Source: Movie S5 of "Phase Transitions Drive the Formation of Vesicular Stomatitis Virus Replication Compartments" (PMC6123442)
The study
VSV is a negative-strand RNA virus that makes its RNA in the cytoplasm, in inclusions with no surrounding membrane. The authors image fluorescently tagged viral proteins in living cells to test the physical nature of these inclusions and which viral components they need.

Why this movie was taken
It follows two differently tagged versions of the same viral protein in one cell. A Vero cell (African green monkey) was infected simultaneously with two recombinant viruses, one expressing P, the viral phosphoprotein, tagged with RFP (red) and the other P tagged with eGFP (green). P marks the viral inclusions; red and green signal at the same place displays as yellow. No drug treatment is mentioned. Single panel, 2D live fluorescence time-lapse, 5 h after infection. The printed clock runs from 0 to about 1 min 57 s, which over 120 frames suggests about 1 s per frame; playback 10 frames per second. Scale bar 10 µm.

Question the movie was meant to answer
How are the two tagged P proteins distributed among the inclusions, and how do the inclusions behave over time?

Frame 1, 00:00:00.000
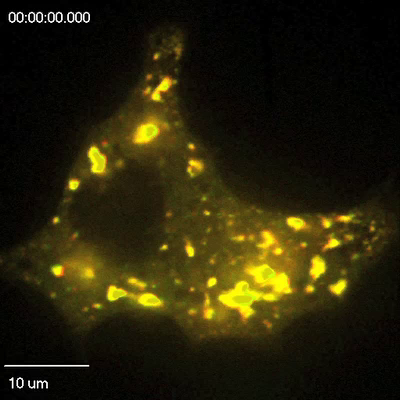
This Vero cell is making VSV RNA in cytoplasmic inclusions built without a membrane. From other work, the viral N protein coats the genome, the polymerase L copies it, and P links the two, tethering L to the template and keeping new N soluble. Each infecting genome first transcribes on its own; its mRNAs are translated in the cytosol, and the new N, P and L gather into inclusions. Because P-RFP and P-eGFP come from different viruses, the experiment asks whether inclusions keep the P of their founding genome or share it, and whether they move, merge or divide.

At 5 h, the P pool is already largely shared: nearly every sizeable inclusion contains both versions. That could arise from exchange through the cytosol, where dim P signal also fills the cytoplasm, or from earlier fusion of inclusions; one frame cannot separate these. Some small puncta look dominated by one tag, but slight offsets between channels could mimic this. P is largely absent from the nucleus. Inclusions range from specks to irregular, lobed bodies several micrometres across, clustered beside the nucleus and extending into the cell's processes, suggesting growth and probably coalescence. The flat, duller centres of the largest are probably signal saturation, not hollow cores.

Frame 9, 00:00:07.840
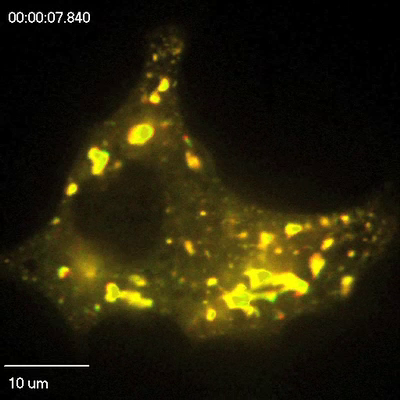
The inclusions are changing shape within seconds, as deformable, liquid-like bodies would and rigid aggregates would not. In the large cluster beside the nucleus, one lobe is drawn out toward the cell's broad process. A small inclusion ahead of it meets its tip at about 4–5 s and is no longer separate by 7 s: probably fusion, though overlap in depth is possible. Below the nucleus, two neighbours lengthen and join end to end by about 4 s, while in the upper process a two-lobed body rounds at both ends and narrows at its waist, still linked at 7.8 s. Joining and splitting could thus both redistribute P, without excluding exchange through the cytosol.

Surface tension would favour rounding, so the stretching probably reflects pulling by motors or cytoplasmic flow; neither is labelled here. Fast puncta appear as paired P-RFP and P-eGFP spots, as expected if the channels are captured in turn, supporting the earlier caution about single-tag puncta.

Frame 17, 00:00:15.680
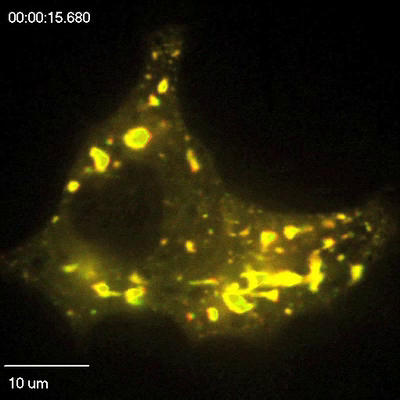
The inclusions are both fusing and being pulled apart, so their P-rich material is flowing between bodies. The drawn-out lobe of the large cluster meets a spindle-shaped inclusion at about 11–12 s, and the two become continuous. Instead of rounding into one drop, the joined material collects at the far end, and by 15.7 s only a narrow neck links it to the cluster. In the upper process, the waist of the two-lobed body gives way by about 10 s, leaving two compact inclusions. Below the nucleus, the pair that had joined end to end becomes two compact bodies held by a thin bridge, so that union may be reversing.

Beside the cluster, a small inclusion is drawn into a thread about 3–4 µm long, as a soft fluid under tension would be. Surface tension would retract or pinch such threads, so persistent pulling, probably by motors or flow, seems to be competing with it. The large inclusion above the nucleus stays compact, suggesting the forces are local. Because both fusing partners already carry P-RFP and P-eGFP, these contacts cannot show how the tags first mixed.

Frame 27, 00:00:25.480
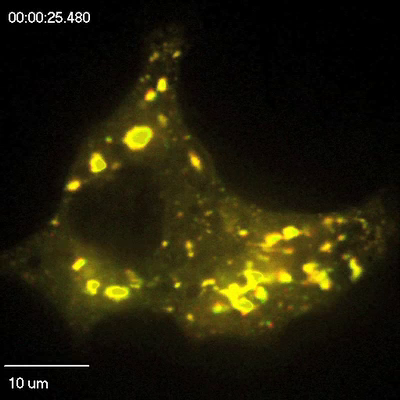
Surface tension now seems to be winning in several places: stretched inclusions shorten or break, and most of the pieces become more compact, as expected of a viscous liquid. The thread beside the large cluster shrinks to a short body by about 20 s, and the cluster's side lobe contracts into a compact inclusion. The long arm reaching into the broad process thins, then a bead forms along it. By about 23–25 s the bead has parted from the far body, which becomes lobed rather than round, so local pulling probably continues there. The arm's dimming may reflect drainage toward its ends, movement out of focus, or both.

Below the nucleus, the thin bridge is lost by about 20 s, confirming that the earlier union reversed; one partner relaxes into a smooth oval. In the broad process, two inclusions come into contact but have not clearly fused. The separated pieces retain both P-RFP and P-eGFP, so fission passes on already mixed P.

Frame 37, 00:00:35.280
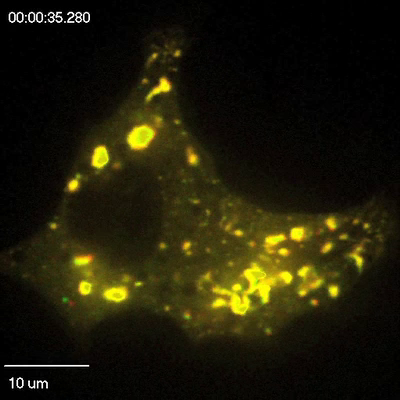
Pulling is again gaining on surface tension in the broad process, and inclusions keep trading material. The lobed far body spreads into several arms by about 28 s, sheds one arm as a separate inclusion by about 32 s, and thins into a dim, patchy network. Drainage or movement out of focus could both contribute to that dimming. The shed piece rounds up within seconds, as a liquid freed from tension would.

In the large cluster, the compact inclusion formed from the side lobe rejoins by about 27 s, while the lower part opens into a U shape and its link to the upper part narrows or breaks. In the upper process, two neighbours touch at about 28 s and by 35 s form one body with a drawn-out tail, so probable fusion has not yet led to rounding.

Contact does not guarantee fusion: the touching pair in the broad process separates by about 30 s. Both P versions remain together in the joined and divided bodies.

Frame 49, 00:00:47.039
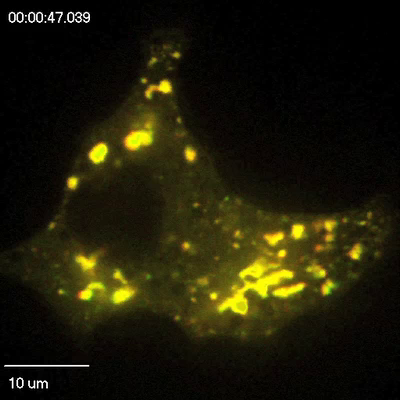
The inclusions are reconnecting into larger networks while still being pulled. By 37 s the bead left from the earlier arm has rejoined the large cluster, and a broad arm grows there. The cluster's U-shaped lower part closes into a compact body, still linked upward by a narrow neck. Beside it, bright material gathers by 41 s, probably from the dim patchy network, so that P had probably spread or left focus rather than dissolved. By 47 s this body is a rod about 4 µm long, parallel to the cluster's arm, as if both were drawn along shared tracks, perhaps microtubules, or by flow.

Below the nucleus, one inclusion dims and spreads at about 39 s, then brightens into a branched body, while its neighbours extend arms by 47 s. The large inclusion above the nucleus also elongates and becomes lobed, so its earlier compactness was temporary. In the upper process, the tail becomes a thin bridge to a smaller body. P-RFP and P-eGFP stay together throughout these rearrangements.

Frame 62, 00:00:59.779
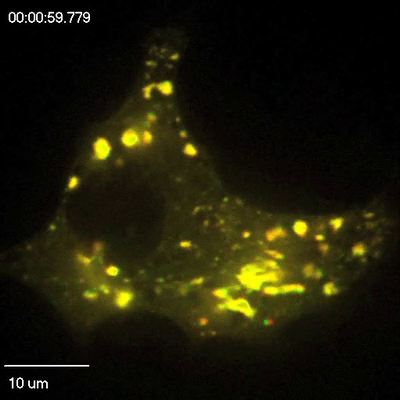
Tension and surface tension are now winning in different parts of the same cell, so the large cluster is drawn apart at its neck while some freed inclusions relax. The neck joining its lower and upper parts gathers into a bead by about 55 s. The bead stays attached to the lower body, while its link to the upper part thins by about 56 s to a fine strand that still persists, much as a stretched liquid filament beads before it breaks. The lower body then elongates, so it is probably still being pulled. In the upper part, the separate arms close into one broad mass, by fusion or overlap in depth. The neighbouring rod stretches to about 5 µm and becomes beaded without clearly dividing.

Above the nucleus, the lobed inclusion pinches into a larger and a smaller body, and the larger rounds up. Below the nucleus, the branched body dims into haze after about 53 s, probably by spreading or leaving focus, while a nearby inclusion becomes compact and round. The upper process keeps its bridge, so not every thin link breaks quickly. The daughter bodies retain both P-RFP and P-eGFP.

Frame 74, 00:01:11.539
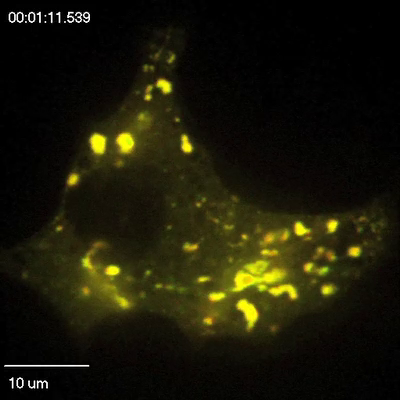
The inclusions keep being drawn out unevenly; one link fails while another thins almost to nothing. The lower body of the large cluster comes free of its bead at about 1:04–1:06, thickens into a crescent, then swings round to point away from the cluster, so it is probably carried or pulled rather than simply relaxing. The bead stays tethered to the upper part by a fine strand until at least 1:07. In the upper process, the bridge dims by 1:11.5 to a faint link beside small beads. It remains brighter than the cytosol, so it may be draining rather than broken. The neighbouring rod stays straight until about 1:04, then its far end bends sharply; the P-RFP and P-eGFP offset there at 1:05.7 probably reflects fast movement between exposures, not unmixing.

Above the nucleus, the smaller body left by the recent pinch fades into haze between about 1:02 and 1:08, by spreading or leaving focus, while two large inclusions stay compact. Below the nucleus, a compact inclusion is pulled into a thin streak, and haze nearer the nucleus resolves into a curved thread. From about 1:04, small puncta line up along the arc from there to the large cluster, perhaps on a shared track. Near the cell's concave margin, a punctum meets a larger inclusion at about 1:07 and they become one elongated body, probably by fusion.

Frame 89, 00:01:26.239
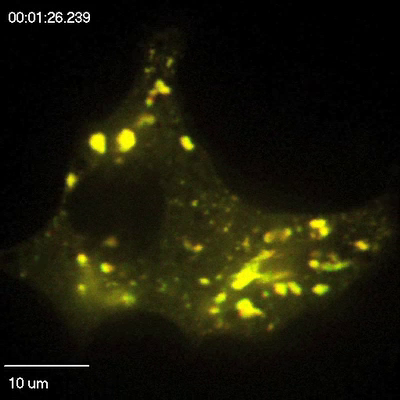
The inclusions are fusing and dividing at the same time, so material keeps passing between bodies. Near the upper edge of the broad process, two compact inclusions approach, are bridged by about 1:21, form an arch by 1:24 and draw into one lobed body by 1:26. This is the clearest fusion here, and the rapid shape change fits a liquid. In the large cluster, the ring-like lobe closes into an arm that meets a small inclusion beyond it at about 1:18–1:21, while the neighbouring arm thins and fades, by drainage, loss of focus or both.

The bent rod pinches at its bend into two compact bodies by 1:26, though they lie so close that a narrow connection may remain. The crescent shortens and thickens but keeps a pointed tail, so relaxation is incomplete. In the upper process, the faint bridge refills from about 1:17, so the beads and main body are again, or were always, continuous. Farther out in the broad process, small inclusions join into a thread. It looks richer in P-eGFP, but its overall P-eGFP share is about 53%, close to the 50% in its neighbour, so there is no sign that the tags are being sorted.

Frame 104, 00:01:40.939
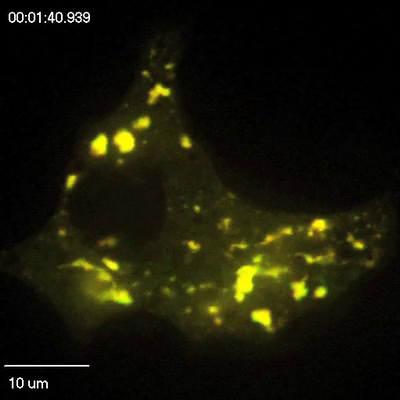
The inclusions are mostly merging in this interval, while tension still draws others into threads. A small inclusion travels to the near end of the large cluster, touches it by about 1:31 and is continuous with it by 1:34, leaving only a knob. Meanwhile the cluster's long arm thins and breaks, and the main body thickens, so some of the arm's material probably drained back.

The two bodies made when the rod pinched touch by about 1:34 and form one lobed body by 1:36, so that division, if it was ever complete, was reversible. The inclusion formed earlier by the arch-like fusion stays joined, although its shape keeps changing, which strengthens the case for true fusion.

Below the nucleus, bright material gathers within the haze from about 1:34, while a compact inclusion nearby is pulled into a thread that appears linked to it by 1:41. Above the nucleus, a faint inclusion in the haze beside the two large ones also brightens sharply at about 1:38–1:41. Condensing material, return to focus or both could explain these brightenings. The merged bodies retain both P-RFP and P-eGFP; their mismatched edges probably reflect movement between exposures.

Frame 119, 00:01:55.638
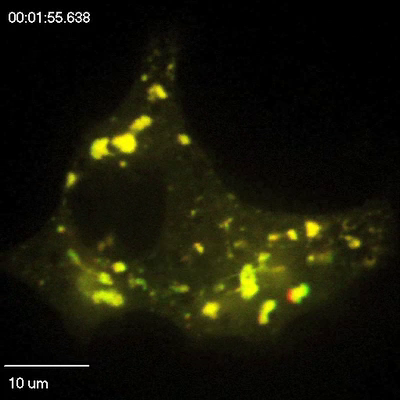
The inclusions end this interval still fusing and being pulled, consistent with liquid bodies in a moving cytoplasm. The lobed body made when the rod halves rejoined meets its round neighbour at about 1:46. By 1:51 they form one elongated body, which is more compact by 1:54, so this is probably fusion. Its opposite P-RFP and P-eGFP edges at 1:55.6, about 0.4 µm apart, most likely reflect fast movement between exposures, because the tags overlapped more closely just before.

Nearby, a tapered inclusion and a small body at its tip become one curved rod that stays bent, while a beaded thread divides into two compact bodies. Along the arc between the inclusions below the nucleus and the large cluster, where puncta lined up at about 1:04–1:13, a row of puncta forms again by 1:52 and gives way to thin P-containing threads by 1:54; most are shorter two seconds later. Reuse of the same path suggests a lasting track, perhaps microtubules. Below the nucleus, the apparent link is lost, leaving separate bodies.

The two large inclusions above the nucleus touch at one corner at about 1:46, part by 1:51, and are linked again by dim bridges at their edges from 1:55. The body that brightened beside them also closes on the nearer one. Contact has not yet led to one rounded body.

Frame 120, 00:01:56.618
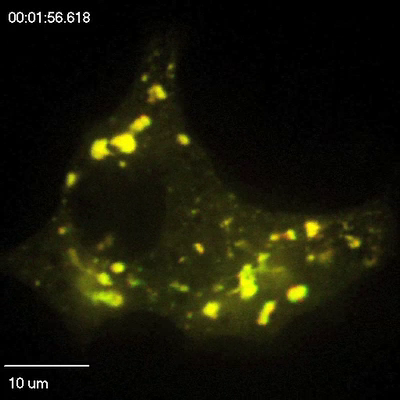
The recently merged inclusion continues to round, as surface tension would make a fused liquid body do. In P-RFP its length-to-width ratio has fallen from about 1.8 at 1:52.7 to 1.3 now, so relaxation takes several seconds rather than one; P-eGFP shows a smaller change. The P-RFP and P-eGFP, offset by about 0.4 µm a second ago, now lie within about 0.15 µm, which supports the earlier reading of movement between exposures rather than unmixing. The neighbouring bent rod straightens slightly but stays about 3.5 µm long, so tension on it probably persists. Beside it, the large cluster keeps its lobes and a short side thread. In the broad process, two small inclusions appear linked by a faint strand with more P-RFP signal, perhaps a thin bridge or fast-moving material. The large inclusions above the nucleus remain distinct lobes joined by dim bridges, either early fusion or close contact blurred together.

Over two minutes, both P versions stay together in nearly all sizeable inclusions while these deform, fuse and divide, as expected of liquid-like compartments sharing one P pool. Because mixing preceded the movie, it cannot separate fusion from exchange through the cytosol as its origin.

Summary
VSV gathers its RNA-making machinery into membraneless cytoplasmic inclusions; from other work, they hold N, P and L and become the main sites of viral mRNA synthesis (PMC2891829). In this Vero cell, P-RFP and P-eGFP already share nearly every sizeable inclusion at 0:00, while dimmer P fills the cytosol and is largely absent from the nucleus.

The inclusions then behave like liquid bodies under uneven tension. From 0:05 to 0:16 the large cluster beside the nucleus sends out an arm that joins a neighbouring inclusion. By 0:25 threads shorten or break and some pieces round up. Between 0:37 and 1:00 the cluster regains an arm and its neck thins to a bead and strand; its lower body breaks free by 1:06, while a neighbouring inclusion stretches into a rod. A bridge in the narrow process thins to a faint link at 1:11, then refills. Two inclusions fuse through an arch at 1:21–1:26. The pinched rod becomes one body again by 1:36, meets its neighbour by 1:46, forms one body by 1:51 and relaxes toward an oval by 1:57. Surface tension probably opposes pulling by motors or cytoplasmic flow throughout.

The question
Both P versions occupy nearly all sizeable inclusions from the first frame (0:00) to the last (1:56.6), each supplying roughly half of the displayed signal, and they remain together through deformation, fusion and division. This is clear for distribution. Single-tag puncta remain uncertain because movement between exposures separates the channels, as in the paired spot at 0:59.8. Both tags fade steadily (cytosolic P-RFP to about half, P-eGFP to about 60%), too slowly to explain local dimming within seconds.

Liquid-like behaviour is well supported by the arch fusion (1:21–1:26), thread breakage (0:20–0:25, 1:06) and rounding over several seconds (1:52–1:57), although some contacts could be overlap in depth. How the tags first mixed is not answered: fusion, exchange through the cytosol and co-assembly from a shared pool all fit. In the study's photobleaching movie, eGFP-P in half an inclusion regains about half its lost signal within a second or so, so tags brought together should mix quickly. Overall, the movie answers the question partly.

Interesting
1. Inclusions near the broad process are repeatedly stretched into rods and threads, some parallel, and puncta line up twice along one arc (1:04–1:13, 1:52–1:54), while those between the nucleus and the narrow process stay mostly compact. The stretching is clear; its cause is a guess. Microtubules are a good candidate: in the study's nocodazole movie inclusions are rounder and stiller than in its untreated movie, as other work also reports (PMC8230417). Actin seems to confine them, since latrunculin increases their mobility (PMC10939199). Image labelled microtubules at one frame per second, with and without dynein inhibition.

2. Large inclusions between the nucleus and the narrow process touch at about 1:46, part by 1:51 and are joined by dim bridges from 1:55, without rounding into one. Fusion may just be starting, surface or cytoskeletal barriers may delay it, or bodies at different depths may only overlap. Confidence is low. Test with longer, fast volumetric imaging and photoactivated P.

3. P-rich material dims into haze and later brightens: in the broad process (0:35–0:41), on the nucleus's opposite side (dimming from 0:53, brightening from 1:34), and above the nucleus (a small body fades at 1:02–1:08; one nearby brightens at 1:38–1:41). Inclusions may reversibly spread or partly dissolve, but movement out of focus is at least as likely. Measure total P per inclusion by fast volumetric imaging, with FRAP for exchange with the cytosol.

